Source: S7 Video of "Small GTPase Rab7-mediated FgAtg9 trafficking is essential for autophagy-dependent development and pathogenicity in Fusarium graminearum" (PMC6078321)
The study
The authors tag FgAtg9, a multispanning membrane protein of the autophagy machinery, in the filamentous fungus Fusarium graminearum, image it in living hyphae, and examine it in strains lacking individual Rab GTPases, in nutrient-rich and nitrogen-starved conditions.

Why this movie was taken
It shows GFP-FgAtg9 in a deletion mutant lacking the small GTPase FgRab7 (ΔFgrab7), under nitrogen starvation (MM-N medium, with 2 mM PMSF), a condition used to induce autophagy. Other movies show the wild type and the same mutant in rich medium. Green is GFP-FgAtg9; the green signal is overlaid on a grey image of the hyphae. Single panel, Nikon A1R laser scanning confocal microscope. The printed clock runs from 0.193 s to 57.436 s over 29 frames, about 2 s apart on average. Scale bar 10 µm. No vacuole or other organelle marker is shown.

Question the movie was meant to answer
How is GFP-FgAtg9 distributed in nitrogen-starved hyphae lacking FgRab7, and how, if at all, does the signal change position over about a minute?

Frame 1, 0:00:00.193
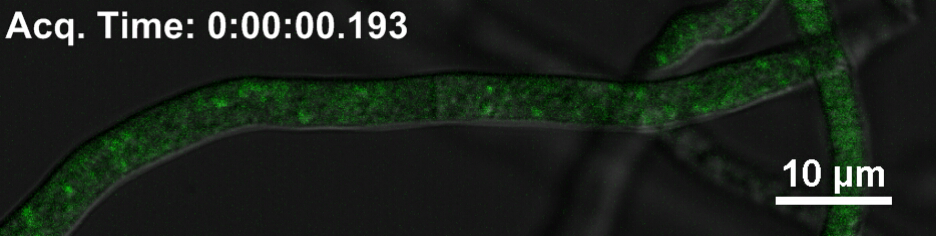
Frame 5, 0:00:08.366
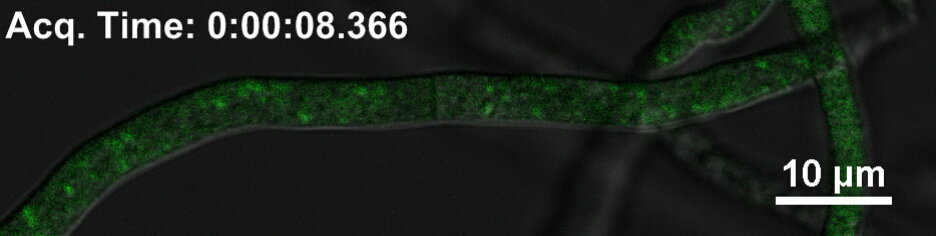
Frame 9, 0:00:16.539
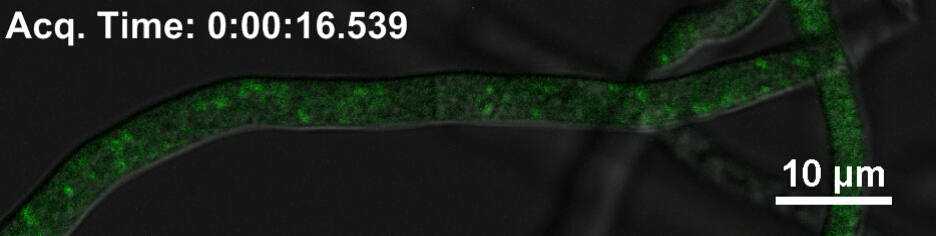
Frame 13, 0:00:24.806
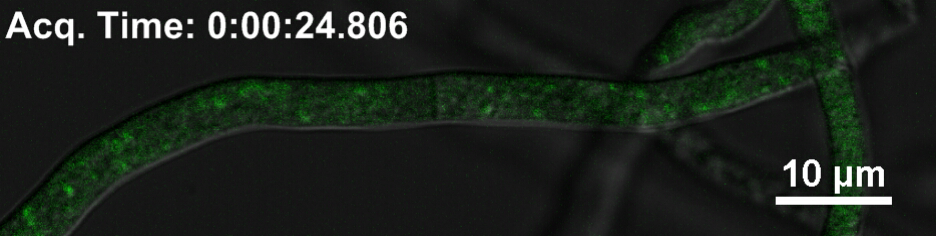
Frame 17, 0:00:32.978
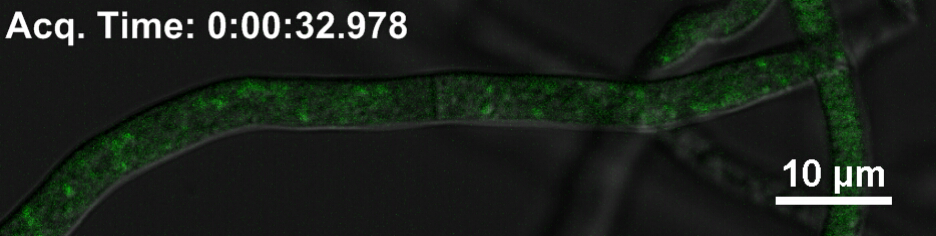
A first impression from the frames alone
The whole cytoplasm is arrested, not only the FgAtg9 carriers. In the frames, the lower-wall spot, the cluster across from it, the pair beyond the septum and the granules seen in transmitted light all keep their sites for 57 s. By the notes' comparison, granules and puncta shift in the starved wild type and the fed mutant (one field each). Losing Rab7 as a motor or fusion factor should not by itself stop unrelated granules. One guess is that a hypha unable to complete autophagy runs short of energy under starvation and its cytoplasm turns solid-like, as reported in starved or energy-depleted yeasts. In that case immobile FgAtg9 would be a secondary effect. A dead or damaged hypha is the main alternative.

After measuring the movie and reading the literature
One starved Rab7-less hypha frozen; cause untested
In one starved fungal filament lacking Rab7, the visible granules as well as the Atg9 spots stay still to within a few tens of nanometres for a minute, so this movie cannot show that Rab7 specifically moves Atg9, and the filament may simply be dead or out of energy.

The cause of this stillness is untested: no death dye, energy sensor, refeeding or second starved mutant movie exists. What is seen comes from one hypha.

The first reader said the arrest includes granules as well as Atg9 spots. In that main hypha it does. On both sides of the probable septum and in the branch, unlabelled granular texture keeps 97-99% of its frame-to-frame correlation over nearly a minute, against 60% in starved wild type, 64% in fed mutant and 76% in fed wild type (one hypha each). Of 46 granules, 98% stay within 0.17 µm to frame 28; of 31 GFP spots, 87% do. Injected displacements put the limit near 20 nm rms. All 43 grey 2-µm windows are more static than any of 44 in the fed mutant. The grey frames are not a pasted still.

Several results go against a total arrest. Some GFP windows and spots are not steady, probably because the signal is dim and bleaching. Granule positions shift by a median 55 nm in the last frames. A few windows in living wild type are as static. A neighbouring upper hypha loses correlation even after alignment (0.81), so drift with defocus and internal motion cannot be separated there; the vertical hypha could not be scored. 'The whole cytoplasm' therefore means the resolved granules and puncta of 1 of 3 in-focus hyphae.

This still matters for the source paper, which plots the GFP kymograph of this movie as evidence that FgRab7 is required for Atg9 trafficking. If granules are equally still, the movie cannot show a carrier-specific defect. The fed mutant is the better test: its Atg9 changes place more slowly than in wild type (GFP ratio 0.67 against 0.21) but is not static, and its granules move. I found no mention of granules, viability or hypha number in the passages retrieved.

I favour loss of metabolic activity, through starvation with PMSF or mounting, because both kinds of particle stop together. Living solidification is a fair rival: starved fission yeast arrest all visible particles reversibly. There it takes days and autophagy mutants arrive later, not earlier, against the suggested link. Autophagy-defective yeast die in nitrogen starvation, but also over days, which weakens my own preference. The diffuse, vacuole-poor look recurs in the paper's other starved mutant hypha, so it does not prove death.

A death dye with refeeding, and granules tracked in many starved mutant hyphae with and without PMSF, would decide. For now this is a measured caveat, one hypha deep.

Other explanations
1. Living, reversible solid-like cytoplasm because autophagy cannot be completed (first reader's guess): about 20%; untested (viability, reversal). For: all resolved granules are arrested in the main hypha; fission yeast in deep starvation show a comparable arrest (PCC 0.966 over 42 s intervals; a different measure). Against: there it takes 5-6 days, and atg1/atg8 mutants enter it 2-3 days later, so autophagy promotes it, the opposite of the proposed direction.

2. Jamming in a granule-packed, vacuole-poor cytoplasm: about 10%; untested. Against: the fed mutant S6 also looks dense and moves.

3. Rab7-specific loss of Atg9 carrier transport as the sole cause in this movie: about 5%. Against: unlabelled granules are equally still here. A Rab7 contribution to slower Atg9 in rich medium stays compatible with S6 (GFP ratio 0.672 against 0.207 in wild type, one hypha each).

4. Display or acquisition artefact: about 2%. Against: unique frames, normal per-frame noise, and a neighbouring hypha that shifts.

The remaining share, about 8%, is for causes not considered.

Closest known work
Nearest, opened: PMC6857596. Starved fission yeast arrest virtually all visible particles, measured by image correlation with dead cells excluded. Same: global arrest including unlabelled granules. Differs: days not hours, proven viable and reversible, autophagy mutants delayed.
PMC4850707 (opened): energy-depleted yeast lose organelle and tracer motion through acidification. Differs in organism, trigger and controls.
PMC3045454 (opened): autophagy-defective yeast die in nitrogen starvation over days; no motility data seen.
PMC4674805 (opened): Fgmon1 (FgRab7 activator) mutant has fragmented vacuoles and blocked autophagy under the same MM-N/PMSF protocol; no cytoplasm motion in the passages read.
PMC10441910 (opened, passages): Fgrab7 mutant lacks detectable endosomes; it has time-lapse movies of the mutant that I did not view.
PMC4811765 (search only): glucose starvation confines macromolecules in yeast.
Left as new: only that in one starved Fgrab7 Fusarium hypha, unlabelled granules are arrested along with Atg9.

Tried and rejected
Rejected: pasted or repeated grey frames, stage drift, green bleed into grey. Insensitive measure: injection test resolves tens of nm, and the same measure finds motion in all five other movies. First masks included bright walls; repeated with interior masks and 2-µm windows. Dropped: the vertical hypha's grey ratio 0.996, probably wall-dominated. S3/S4 gave no usable 2-µm windows, have weak grey texture (std 1.1-1.3) and drift, so are supporting only. Upper hypha: arrest could not be established. S2 not opened (five-movie limit).

